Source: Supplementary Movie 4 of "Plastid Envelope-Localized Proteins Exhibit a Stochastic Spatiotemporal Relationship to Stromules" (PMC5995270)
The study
Plastids sporadically extend and retract thin stroma-filled tubules called stromules. The authors use discrete patches of fluorescent fusion proteins on the plastid inner envelope membrane as position markers in living Arabidopsis thaliana, to ask how a protein's location relates to the plastid body and its stromules.

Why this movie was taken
It is the time-lapse behind a figure panel on the arc6 mutant, which has abnormally large chloroplasts. According to the text, this line carries tpFNR-EGFP (stroma, green) and the sugar-phosphate transporter fusion GPT1-mEosFP (inner envelope patches, red after photo-conversion with violet-blue light). Chlorophyll autofluorescence is false-coloured blue. Green and red together look yellow to orange. Single-panel confocal view. The tissue and any treatment are not stated for this movie. The frame interval and total duration are not given and no clock is printed. Scale bar 5 µm.

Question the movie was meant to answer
How do the shape and position of the labelled patches relate to the plastid body and any stromules over time?

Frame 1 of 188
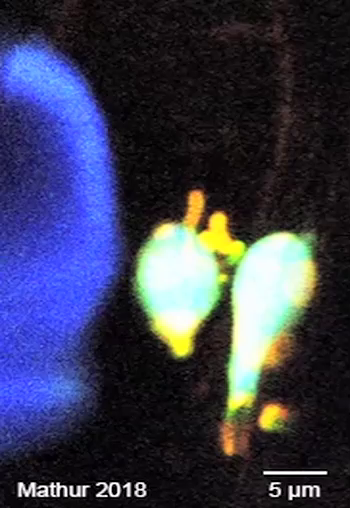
These are plastids of an Arabidopsis *arc6* mutant. ARC6 normally anchors the FtsZ division ring at the inner envelope; without it chloroplasts divide poorly and can become giant. Each plastid encloses stroma and thylakoids within a double envelope, whose inner membrane carries transporters such as GPT1, which exchanges glucose-6-phosphate for phosphate. Stromules are envelope-bound extensions of the stroma, generally thought to be shaped by the cytoskeleton and neighbouring membranes. Here tpFNR-EGFP marks stroma and GPT1-mEosFP forms patches that should reveal whether membrane protein stays put, moves or changes shape as the envelope deforms.

At the start, two plastids about 6 µm wide contain both chlorophyll and stromal FNR, and both are drawn out: one narrows to a short beak, the other to a long tail. GPT1 is concentrated at the beak, along the flanks and near the tail's end, and in a narrow projection and lobed cluster beside the first plastid. Some of these have little FNR signal, so they may be membrane-rich; whether all connect to a plastid is unclear in one optical plane. The huge neighbouring chloroplast shows essentially only chlorophyll, probably because it lies in another cell or lacks detectable fusion protein. Stromule movement cannot yet be judged.

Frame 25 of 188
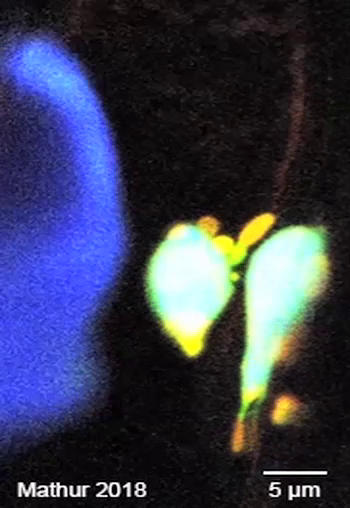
The envelope beside the first plastid is being remodelled, and GPT1 patches change shape with it. The narrow projection, about 3 µm long at the start, quickly shortens to a rounded patch against the plastid and stays that way, as a retracting stromule would, although tilting out of the optical plane could look similar. The neighbouring lobes draw in against the plastid. Late in the interval, one lobe abruptly stretches into an elongated patch about 3 µm long, angled toward the second plastid.

FNR now marks a narrow neck at the base of this patch, which strengthens the case that the cluster belongs to a stroma-filled stromule. The GPT1-bearing membrane probably lengthens as the tubule is pulled, perhaps by actin-myosin or ER contacts, neither of which is labelled here.

GPT1 at the beak and tail end keeps its place, so the rapid remodelling is local. The plastid bodies barely deform; their shared shift is mostly drift.

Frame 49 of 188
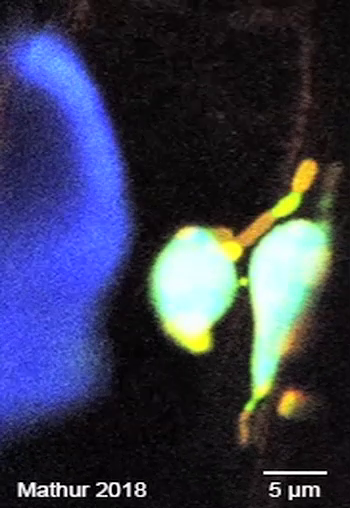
The first plastid's stromule retracts, then unfolds and extends much further. The elongated patch from the last note first draws back to a rounded lobe, so that extension was brief. The lobe's FNR-rich neck then swings toward the second plastid, carrying the lobe with it as the free GPT1 tip and exposing a dimmer GPT1 stretch that runs back to the first plastid. The tubule is at first sharply folded, with its tip pointing back; it then swings open and straightens to about 9 µm, beyond its neighbour.

The lobe can be followed throughout, so the extending tubule is the same structure, not a new one. The order basal GPT1, FNR-rich stretch, GPT1 tip is visible once the tubule unfolds and survives straightening, arguing against free mixing of GPT1 along the membrane. The basal stretch lengthens while the tip patch stays 2–3 µm long, so the membrane probably stretches unevenly or slack is paid out. The fold suggests a mid-tubule contact, perhaps with cytoskeleton or ER, though cytoplasmic flow could also swing it.

A faint tubule beside the tip has the same marker order and rises with it step by step; it is probably an optical double near the cell wall, not a second stromule. The first plastid's beak blunts, but its GPT1 stays there; the second plastid's tail patch also holds position.

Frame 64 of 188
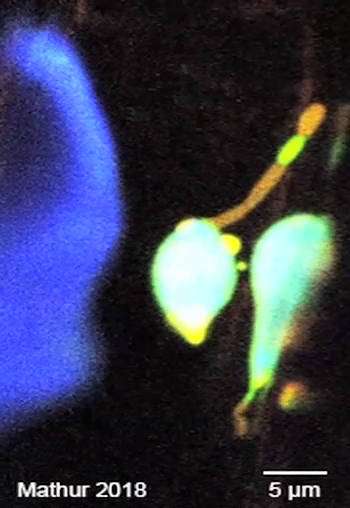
The first plastid's stromule keeps extending, from about 9 to 13 µm, and nearly all the gain is in its basal GPT1 domain. That domain roughly doubles, from about 3.5 to 7 µm, while the FNR-rich swelling and the GPT1 tip patch each stay near 3 µm and are carried outward in the same order. Most extension comes early; the tip then nearly pauses before advancing again.

The tubule also changes how it meets the plastid. It had seemed to start at the bright lobe, but its base now clearly lies on the plastid's upper shoulder, and the lobe is left behind as a separate round patch. The small GPT1 patch on the shoulder disappears as the tubule straightens, so it was probably a slack loop of the same tubule. Lengthening may therefore combine stretching with unfolding or feeding-in of membrane at the base, while a pull acts nearer the tip.

The beak sharpens again and keeps its GPT1, and the second plastid's tail patch barely changes.

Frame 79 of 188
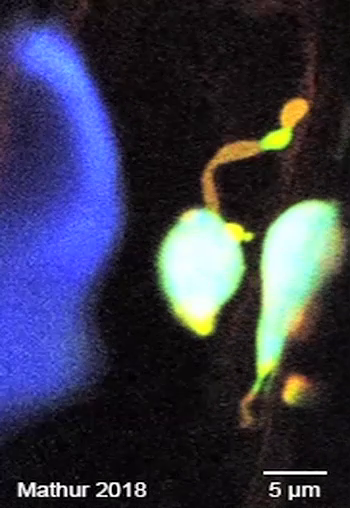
The first plastid's stromule stops extending and bends instead. It first straightens, then a kink forms in the basal GPT1 domain close to the plastid. The kink moves outward to about 3–4 µm from the base, sharpens into a corner and relaxes into an arc. The distance from base to tip falls from about 12.5 to 11 µm, while the length along the tubule stays near 13–14 µm, so this is slack or sideways deflection, not retraction. The sharp corner suggests a local pull or contact, perhaps from ER or cytoskeleton, though cytoplasmic flow or plastid movement could also bend it. In tobacco epidermis, kinked stromules were found where two microtubules meet (PMC5815851), but no such track is labelled here.

GPT1 domains bend without splitting or spreading into the FNR-rich segment. That segment and the tip patch later pivot at their narrow junction, which probably acts as a flexible hinge.

On the plastid's flank, the small nearby dot moves up to meet the lobe. No thread is visible between them, so it could be a bead on an unresolved connection or a separate vesicle that has come to rest there. GPT1 at the beak and the second plastid's tail stays put.

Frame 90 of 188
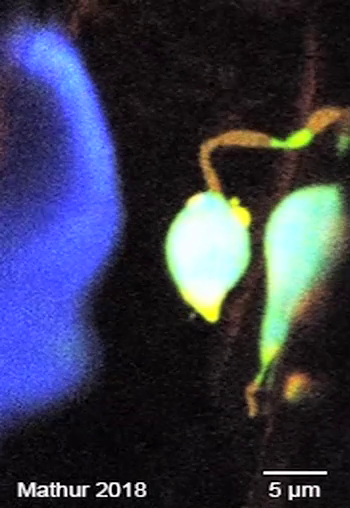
The first plastid's stromule keeps its bend near the base but is drawn outward again beyond it. The GPT1 tip patch pivots from pointing away from both plastids to lie more in line with the tubule. The whole tubule is now about 16 µm long, up from about 14. The tip patch itself stays near 3 µm: late in the interval its end meets the faint optical double beside the cell wall, which makes it look longer than it is. The FNR-rich stretch changes from a compact swelling to a narrow neck plus a bead, growing from about 2.5 to 3–4 µm. This would fit tension near the tip, with a persistent contact perhaps holding the corner.

The basal GPT1 domain becomes thin near the plastid and swollen farther out, with only a modest gain in length. Its boundary with the FNR neck stays sharp even as the tubule's width changes, again arguing against free mixing.

On the plastid's flank, the small FNR- and GPT1-positive dot moves about 3 µm, reaching the second plastid's edge and following it, then returns to a new spot on its lobe. It does not stay attached to the neighbour, so fusion is unlikely. A return could reflect an unresolved tether, but a freely moving vesicle remains possible.

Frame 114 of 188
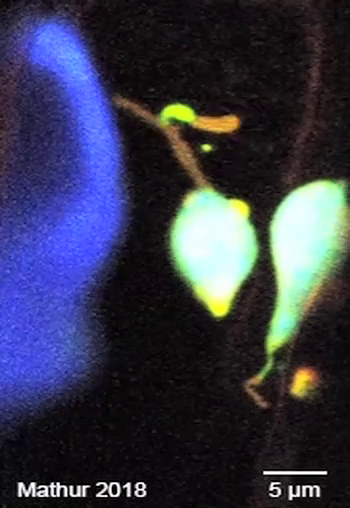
The first plastid's stromule branches at its persistent corner. A spur about 1.5 µm long appears there, vanishes, then re-forms and quickly grows to about 6 µm, shortening slightly afterwards. Earlier notes inferred a local pull at this corner; a second pull there, perhaps through ER or actin-myosin, would fit, though neither is labelled.

GPT1 fills the branch with little detectable FNR, and the GPT1 stretch between corner and FNR segment shrinks from about 4 µm to almost nothing. GPT1-bearing membrane was therefore probably drawn around the junction into the branch and base, pulling the FNR segment to the fork, where it arches. That segment and the tip patch stay distinct at about 3 µm each, so the basal domain changes shape without mixing with them.

The small FNR- and GPT1-positive dot leaves its lobe and lies about 5 µm away with no visible link. This weakens the tether idea and favours a free vesicle, though a very thin tether remains possible.

On the second plastid, the tail's GPT1 patch swings into a hook but stays terminal.

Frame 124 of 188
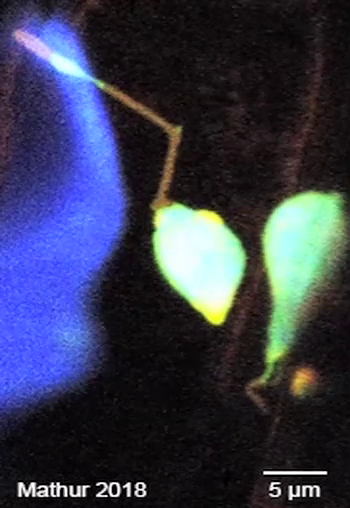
The first plastid's stromule loses its fork and becomes one long, angled tubule again. The FNR segment slides along the spur to its end, dragging the GPT1 tip patch behind it, and then the tip swings outward past the giant chloroplast's edge. This switch is fast; afterwards the tubule mostly thins and straightens, reaching about 20 µm. The spur has thus become part of the main tubule, so the branch was transient.

GPT1 order is restored as basal domain, FNR segment, tip patch. The basal domain lengthens from about 10 to 13 µm, whereas the tip patch stays near 3–4 µm, again showing uneven deformation without visible mixing. Overlap with the giant chloroplast does not establish contact.

The corner sharpens and stays nearly in place while the plastid's upper end swings away, consistent with an external anchor, perhaps ER or cytoskeleton. The small dot repeatedly meets this corner, then leaves it: one frame before the end it lies about 6 µm away, beside the outer arm near the giant chloroplast, and then it is no longer distinguishable. The corner keeps a much fainter FNR-positive point of its own. So large a jump with no visible link favours a free vesicle carried along the tubule's route, though whether it finally docks, passes behind the chloroplast or leaves focus is unclear. GPT1 at the beak stays put, while the flank lobe flattens.

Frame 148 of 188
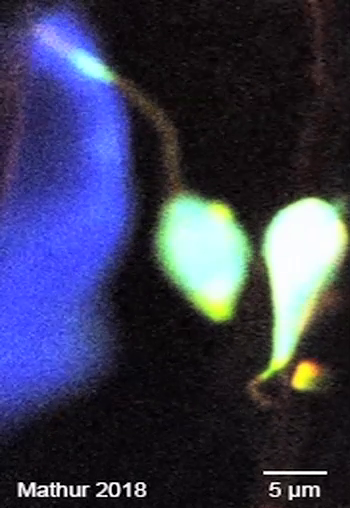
The first plastid's stromule relaxes from a taut, cornered tubule into a smooth arc and shortens from about 20 to 18 µm, as would happen if the pull at its tip or corner weakened. The tip first recedes about 2 µm, creeps outward again by a similar amount in the middle of the interval, then recedes once more, so the relaxation is not steady. The corner opens gradually and rounds fully only late. The plastid's upper end also swings back beneath the bend.

GPT1 order is unchanged. The basal domain accounts for most of the shortening, from about 13 to 11 µm, while the tip patch stays near 3–4 µm. The FNR segment's thin neck draws into a compact spindle, as if stroma refilled it; its shifting colour mix mainly reflects overlap with chlorophyll.

The faint FNR-positive point stays at the corner for most of the interval, drifting less than 1 µm, and fades as the bend becomes smooth. Since the small dot had already left, this point is more likely a remnant of the branch or a small stromal pocket in the tubule. It fades just before the plastid goes out of focus, so release from an anchor there would fit, but remains a guess.

GPT1 at the beak, flank and second plastid's hooked tail stays put.

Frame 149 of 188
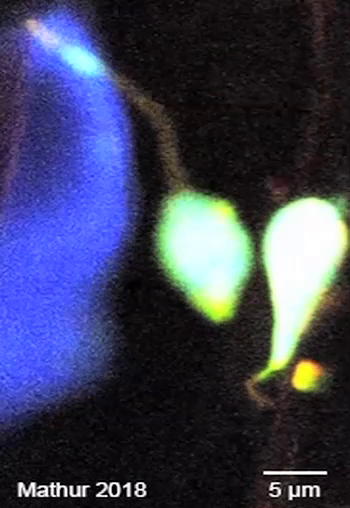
The first plastid's stromule appears to stop relaxing and be drawn slightly outward, but it is badly out of focus here. Its FNR segment and GPT1 tip patch both seem to lie about 1 µm farther from the plastid, keeping their lengths (about 4 and 3 µm) and order. The basal GPT1 domain, still rooted on the plastid's upper end, takes up the difference, going from about 11 to 12 µm as its smooth arc becomes more angular. A renewed pull near the tip would fit, with the outer part carried along as a unit. A small tilt of the tubule through the focal plane would look much the same, and a single frame step cannot separate the two. The returning angle is therefore weak evidence that the bend is still held.

The plastid bodies and the giant chloroplast hardly move. GPT1 at the beak, upper flank and second plastid's hooked tail keeps its place, so any movement is confined to the stromule.

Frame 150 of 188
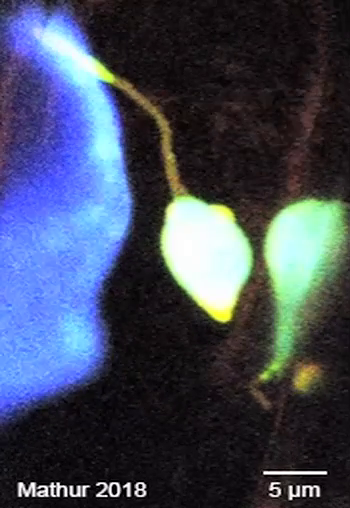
The first plastid's stromule is probably close to its earlier relaxed length, not being pulled out further. The tip and the FNR segment's inner end both lie about 1 µm back toward the plastid, and the basal GPT1 domain measures about 11 µm again. The focal plane also shifts, sharpening this plastid and its tubule while the second plastid blurs, so the renewed pull in the last note was probably largely a tilt or focus effect, as was the returning angle; the bend is again a smooth arc.

Back in focus, the basal domain shows weak green signal along with GPT1, as it and the tip patch did earlier, with only a slight rise relative to GPT1. A narrow stromal channel to the plastid would fit, but unconverted GPT1-mEosFP also emits green, so FNR in this stretch is not proved. It meets the FNR segment at a sharp step in width and stromal signal. The segment's exposed end carries both signals, so the domains differ in relative content, not in strict absence of one marker.

GPT1 forms distinct caps at the beak and upper flank, with the second plastid's tail patch still in place.

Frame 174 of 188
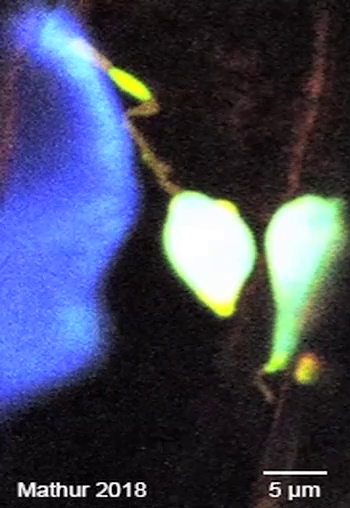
The first plastid's stromule goes slack and folds instead of shortening. Its FNR segment and GPT1 tip patch move about 3 µm back toward the plastid, keeping their order and roughly 4 µm lengths. This brings the ends of the basal GPT1 domain from about 10 to 7 µm apart, yet its contour stays near 10–11 µm, so little membrane is taken back into the plastid. Loss of pull near the tip would fit.

The slack is redistributed quickly. A sharp zigzag forms near the base, giving way to a small side spike that shrinks, re-forms and is then lost as the base straightens. A hairpin then forms beside the FNR segment, at the giant chloroplast's edge. Such moving corners suggest brief local pulls, perhaps by ER or cytoskeleton, though buckling during the outer part's return could also produce them.

Faint FNR points remain in the basal domain, probably small stromal pockets. GPT1 folds with the tubule without visible mixing, while the body and second plastid's tail patches stay put.

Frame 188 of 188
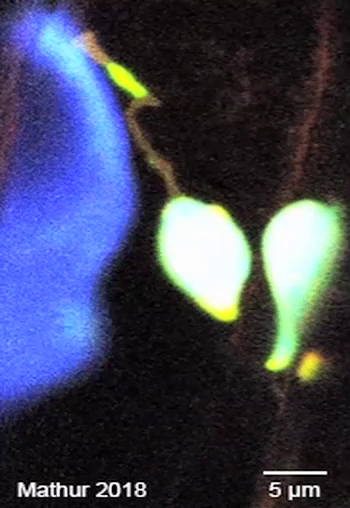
The first plastid's stromule stays slack and keeps refolding rather than being pulled back in. The fold beside its FNR segment opens into an S-curve, re-forms briefly as a sharp hairpin, then shrinks to a short point. A side spike near the base also comes and goes. The basal GPT1 domain's contour stays near 10 µm, while the FNR segment remains about 4 µm with the GPT1 tip patch beyond it. Shifting pulls from ER or cytoskeleton, or passive buckling in moving cytoplasm, could produce this.

The membrane domains thus keep their order to the end, bending without visible mixing. GPT1 also stays at the first plastid's beak and flank as the beak broadens slightly; dimming midway is probably a focus change.

The second plastid's tail still ends in a short FNR-positive foot, but the thin, hooked GPT1-bearing end beyond it fades from view. The plastid blurs over the same period and then sharpens again, while the hook recovers only partly. It has therefore probably left the optical plane or dimmed; nothing shows it being pulled in.

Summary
Each plastid encloses stroma in a double envelope that can be drawn into tubules. GPT1 marks inner-membrane patches and FNR marks stroma. Times are frame numbers because the interval is unknown. The first plastid's stromule shortens, briefly extends and retracts (1–30), then unfolds with its former lobe as the tip and straightens, reaching about 13 µm by 64. It bends at a corner near its base and reaches about 16 µm (65–90), forms a transient GPT1-rich branch there (94–114), then becomes one tubule of about 20 µm (by 124). It relaxes unevenly to about 18 µm by 148. The step at 149–150 was probably mostly tilt or focus. It then goes slack and refolds to the end, with its contour nearly kept.

The plastid bodies change much less, so remodelling is concentrated in the stromule. Pulling by cytoskeleton or ER would fit the corners and abrupt extensions, but neither is labelled, and cytoplasmic flow or buckling could contribute.

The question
GPT1 patch shape follows local envelope shape. Patches form caps at the first plastid's beak and flank, and elongated domains in its stromule. Beak GPT1 keeps its place throughout. From about 35 onward, the stromule keeps the order basal GPT1, FNR-rich segment, GPT1 tip, and the tip can be followed back to the lobe that stretched at 23. The basal domain stretches, folds and enters the branch, whereas the tip stays near 2–4 µm. Patches therefore travel with the membrane without visible mixing. A companion movie of the study also shows a GPT1-rich base with a separate FNR-rich end, branching at its corner.

The movie answers this partly: shape and relative position are clear, but one optical plane hides some connections, and not every patch near the plastid at the start can be assigned. Faint doubles beside the cell wall are probably optical and are not counted as stromules. Slow exchange of individual GPT1 molecules remains untested, and overexpressed envelope proteins can themselves form large patches (PMC4719081).

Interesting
1. An FNR-rich segment persists between GPT1-rich domains from about 35 to 188. It could be a stromal pocket held by narrow necks or distinct membrane. Its persistence is clear, the cause uncertain; unconverted mEosFP could account for the weak green signal in the GPT1 domains. FRAP of stroma-only FNR-EGFP and electron microscopy would test for restricted exchange.

2. The stromule's corner is present from about 79, gives rise to a branch by 114, and from 116 to 141 stays within about 1 µm while the plastid's upper end swings. This could be a contact where a second pull acts; I am moderately confident of an external constraint, not of its identity. In other work, kinked and branched stromules occur at microtubule junctions (PMC5815851), and branching follows ER tubules (PMC10726010). ER, microtubule and actin markers, with drugs against each filament system, would test it.

3. A small dot with FNR and GPT1 signal, about 0.7 µm across, leaves the flank lobe, meets the corner (116–122) and then appears about 6 µm farther along the outer arm (123) before being lost. A free vesicle now seems likelier than a bead on an unseen tether, with moderate confidence; its origin is unknown, and a very small plastid is possible since *arc6* pavement cells contain mini-plastids (PMC5821325). Fast three-dimensional imaging, photobleaching and an outer-envelope marker could distinguish them.

